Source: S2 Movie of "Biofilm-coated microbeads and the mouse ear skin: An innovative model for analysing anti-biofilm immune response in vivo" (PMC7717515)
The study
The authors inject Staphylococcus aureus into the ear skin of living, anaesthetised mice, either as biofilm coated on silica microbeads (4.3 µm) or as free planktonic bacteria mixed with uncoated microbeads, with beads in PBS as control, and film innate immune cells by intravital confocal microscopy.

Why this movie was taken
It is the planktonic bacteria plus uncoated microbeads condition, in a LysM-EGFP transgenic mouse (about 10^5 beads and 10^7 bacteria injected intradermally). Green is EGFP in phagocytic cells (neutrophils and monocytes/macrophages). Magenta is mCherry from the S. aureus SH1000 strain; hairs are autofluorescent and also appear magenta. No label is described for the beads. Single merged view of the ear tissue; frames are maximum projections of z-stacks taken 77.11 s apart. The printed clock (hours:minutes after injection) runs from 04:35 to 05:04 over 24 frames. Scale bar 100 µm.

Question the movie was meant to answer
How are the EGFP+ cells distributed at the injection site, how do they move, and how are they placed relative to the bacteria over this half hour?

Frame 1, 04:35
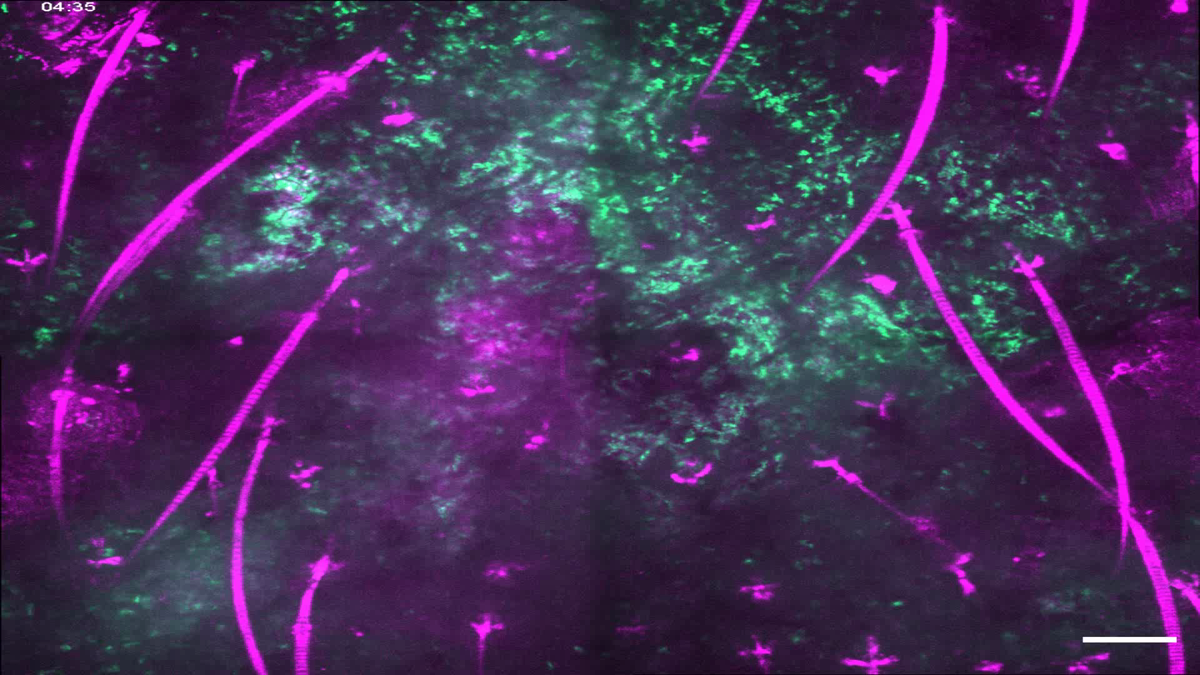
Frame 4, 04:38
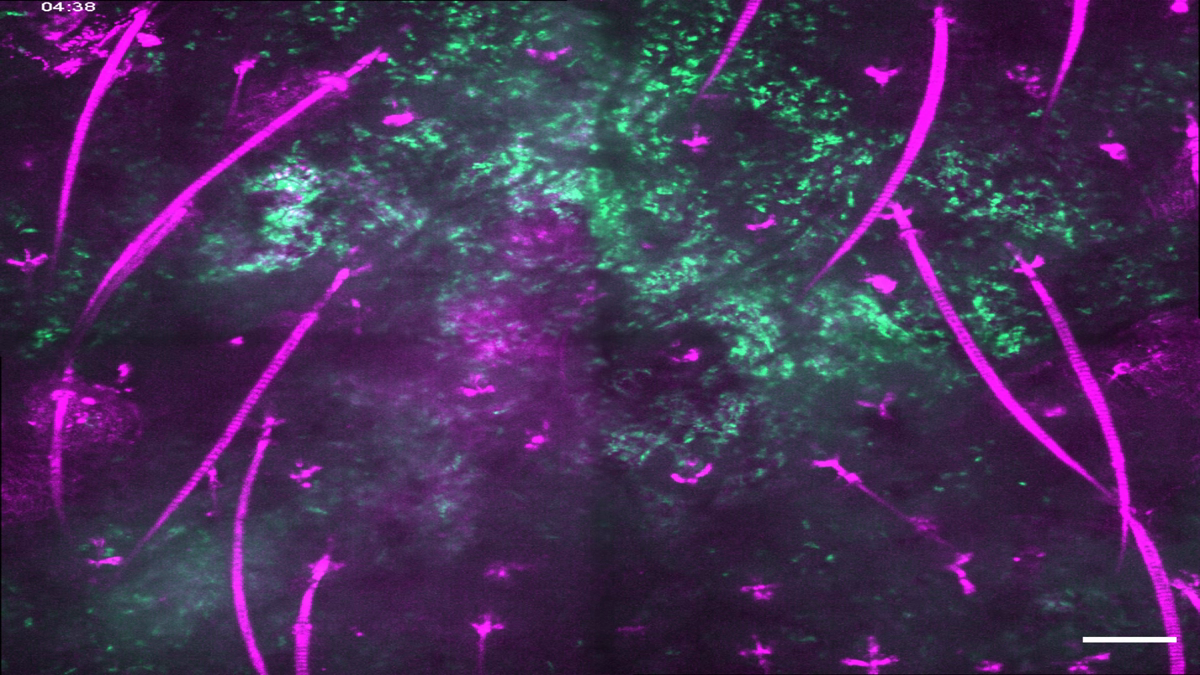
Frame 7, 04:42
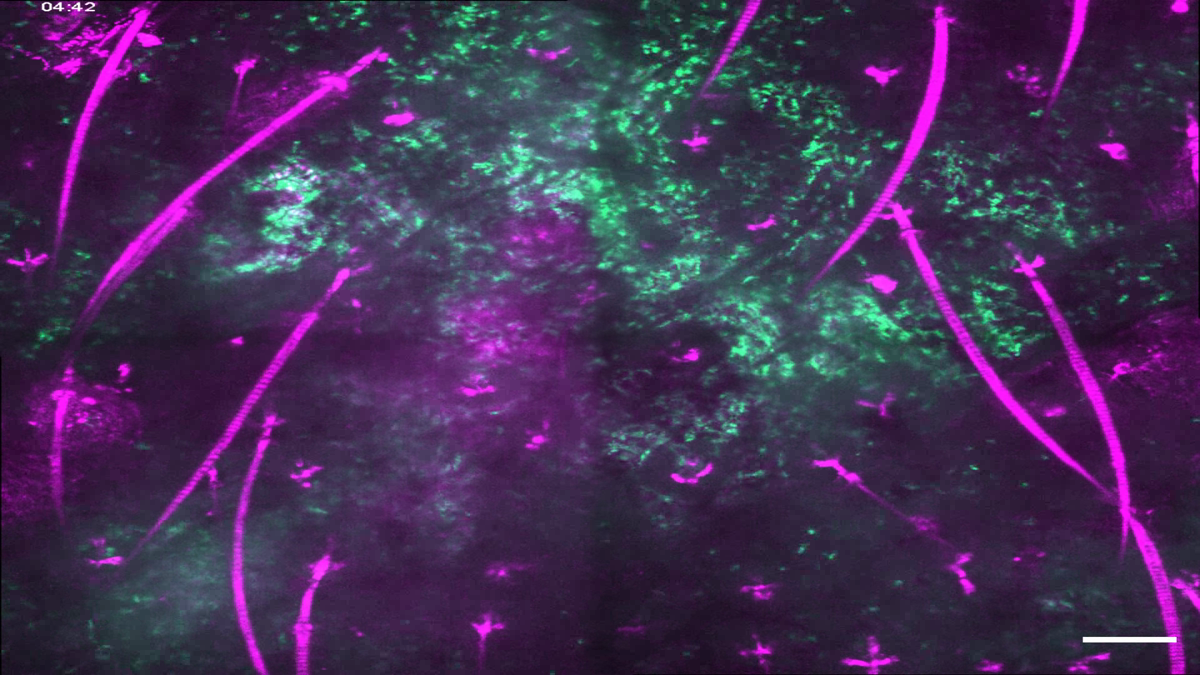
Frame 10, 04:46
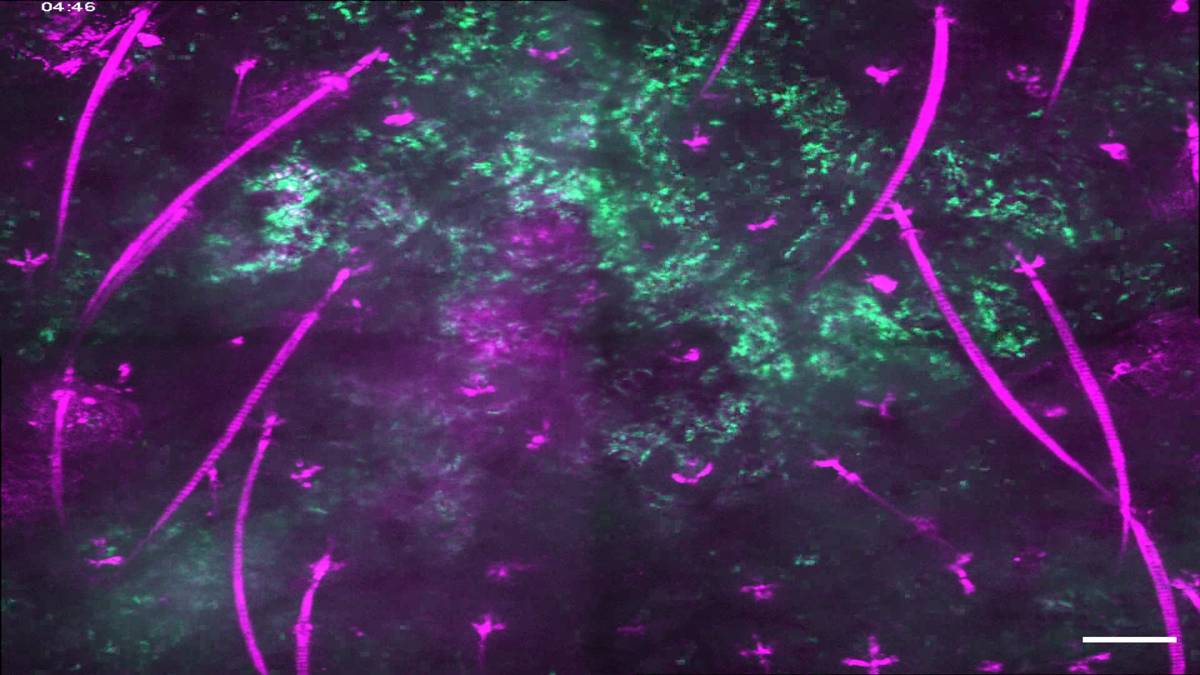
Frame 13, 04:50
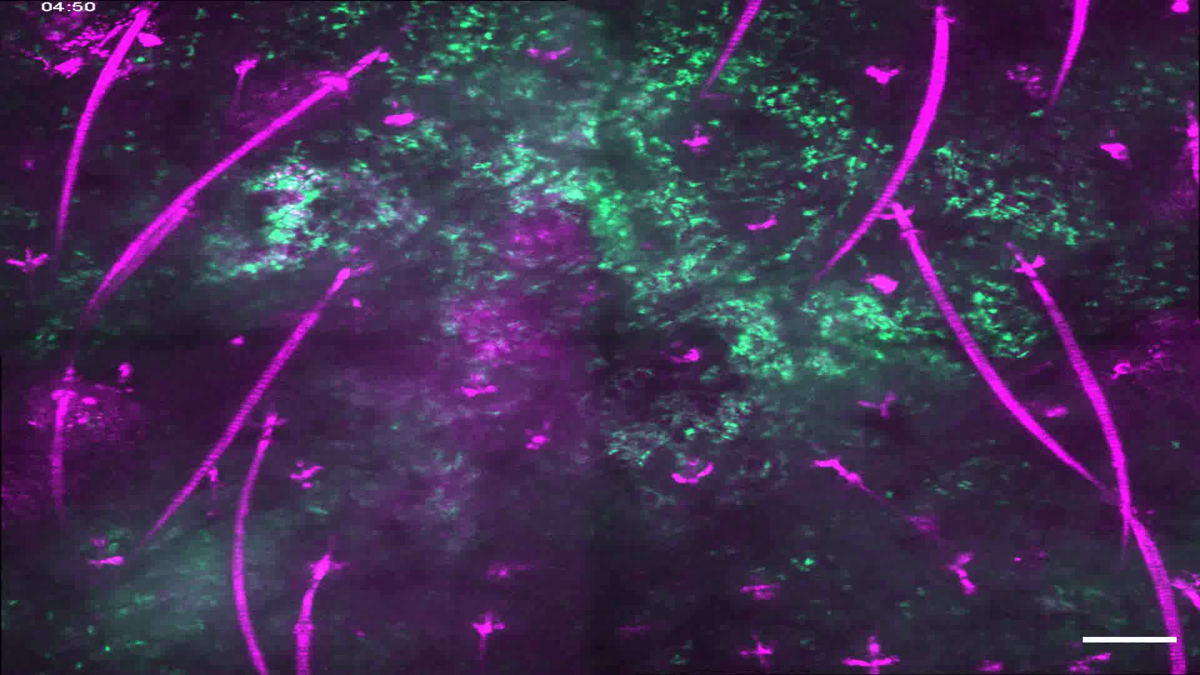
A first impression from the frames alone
A cell-poor patch persists although motile phagocytes border it. Seen: arc cells change positions at almost every time point, yet the patch interior stays sparse and only occasional cells appear in it. Cells wandering freely at this motility should have tended to blur the boundary in half an hour. Inference: the edge is actively or physically maintained, by dense matrix, a follicle or gland unit, a fluid pocket, or a cue that turns cells back. The small branched autofluorescent structures inside suggest a skin appendage could be involved.

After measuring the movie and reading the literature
Immune cells flow around a fixed skin gap
In infected mouse ear skin, moving immune cells ring one patch roughly 0.1 mm across and leave most of it empty for half an hour; hair roots usually sit in such thin spots, but slow cell movement alone could also keep this one empty.

What fills the gap could not be tested, and the main test for a guarded border came out against it. The gap itself is real. About five hours after free bacteria and beads were injected, green phagocytes form a ring beside the upper hair in 24 of 24 frames. Two cores inside stay nearly empty: 13% and 5% of their area is ever covered by a cell, against 89% and 70% of the arcs. Five of 367 longer tracks touched a core. The middle is not empty; dim cells cover 60% of it over time. Cells in the right arc change places fast, those in the left arc less so, and drift is small. Fig 5A/B shows the gap in true proportions; the movie is squashed vertically.

The reader argued that wandering cells should have blurred the edge. They need not. Replaying real steps in random directions gave 1.03 late cells per frame in the early-defined hole [0-2.9]; the movie had 1.25. One of six distance bands, 15-20 px inside, held fewer cells than expected, but not at the strictest linking, deeper bands did not, and a band outside the ring misfitted too. This is a hint of an edge, no more.

Rounded gaps appear in both other movies, including beads without bacteria, so infection is not needed. Hair roots are the best candidate. Stumps well away from hair shafts have thinner surroundings in 11 of 12 cases here and 12 of 13 in the biofilm movie, with under half the occupancy in 10 of 12 and 11 of 13; shaft points far from stumps reach that in 12 of 25 and 15 of 46. Both stumps in this patch follow the pattern. Against this, shafts are depleted as well, so shading contributes; the bead-only movie shows no significant effect (5 of 7); and most enclosed holes contain no stump (4 of 18, 8 of 28, 0 of 2), little above chance. The upper core has no stump at its centre, yet keeps its green haze, so it is not simply dark.

My reading, inferred at about 60%, is a follicle or gland occupying the space, helped by slow cells. Collagen, fat, vessel, fluid or cells at other depths remain possible.

The passages read in the source discuss recruitment, contacts and speed, not the gap. The group's earlier paper marks follicle bases while tracking cells; in dermatitis neutrophils gather at follicles. The original z-stack with collagen, lipid and vessel signals would decide.

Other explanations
1. Slow motility alone, no barrier (about 20%). For: an early-defined hole had 1.25 late cells per frame against 1.03 [0-2.9] for replayed random steps, deep part 0 against 0.24, p 0.43; the uncorrected version gave 2.8 against 4.9 [2.2-8.0]. Neither rejects free wandering. Against: one of six distance bands, 15-20 px, has 0.67 late cells per frame against 2.8 [1.3-4.6] (16 px gate) and 3.9 [1.8-6.2] (24 px), while outside the ring 3.17 against 3.18; but at the 10 px gate it is within range (1.56 [0.33-3.00]), deeper bands are not depleted, and the 5-10 px band outside the ring also misfits (27.9 against 36.7 [31.4-42.8]), so the null model is imperfect. 2. Dense collagen, fat lobule, vessel or fluid pocket (about 12%): cells file along dark straight bands at the lower edge, but no label tests this. 3. Optical: cells out of the stack or shaded (about 6%). Haze remains in the core, but shafts also show depletion. 4. A cue repelling cells (about 2%): untested; holes without bacteria in S1 make an infection-specific cue unnecessary.

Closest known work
Nearest opened: PMC6990489 (keyword passages), same group and ear model; marks 'base of hair follicles' in a tracking figure and reports cells kept at the periphery of biofilm. Differs: no cell-free follicle zone in the passages read; figure not viewable. What is left as new is only the count of phagocyte-poor surroundings round hair stumps and this one gap. PMC11971313 (keyword passages): neutrophils migrate toward hair follicles over 3 h, cluster there and cross the epithelium; this is contact dermatitis and runs opposite to exclusion, though a ring round a follicle could fit both. PMC8435793 (keyword passages): same ear model, planktonic sites invaded, biofilm avoided; no anatomical hole. PMC10136781 (keyword passages): same ear model with a parasite; follicles only as autofluorescence. PMC4866325 (keyword passages): T cells cluster round follicles. PMC13556241 (not opened, abstract only): neutrophils kept out by biofilm polysaccharide.

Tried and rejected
Random-walk and track-bootstrap entry tests did not reject free wandering. Stumps against random positions were strongly depleted in main and S3 (0 of 5,000 draws as low in each) but not S1. The first shaft control suggested no specificity; a stricter one separating stumps from shafts kept a stump excess, without removing shaft depletion. Automated holes mostly lack a stump. Tracking speeds were gate-dependent and not used as absolute values. Direct tracking of turning at the border was not attempted: cells are too dense and the video too compressed. Nine literature searches found no paper describing these gaps; a limited search of open papers.

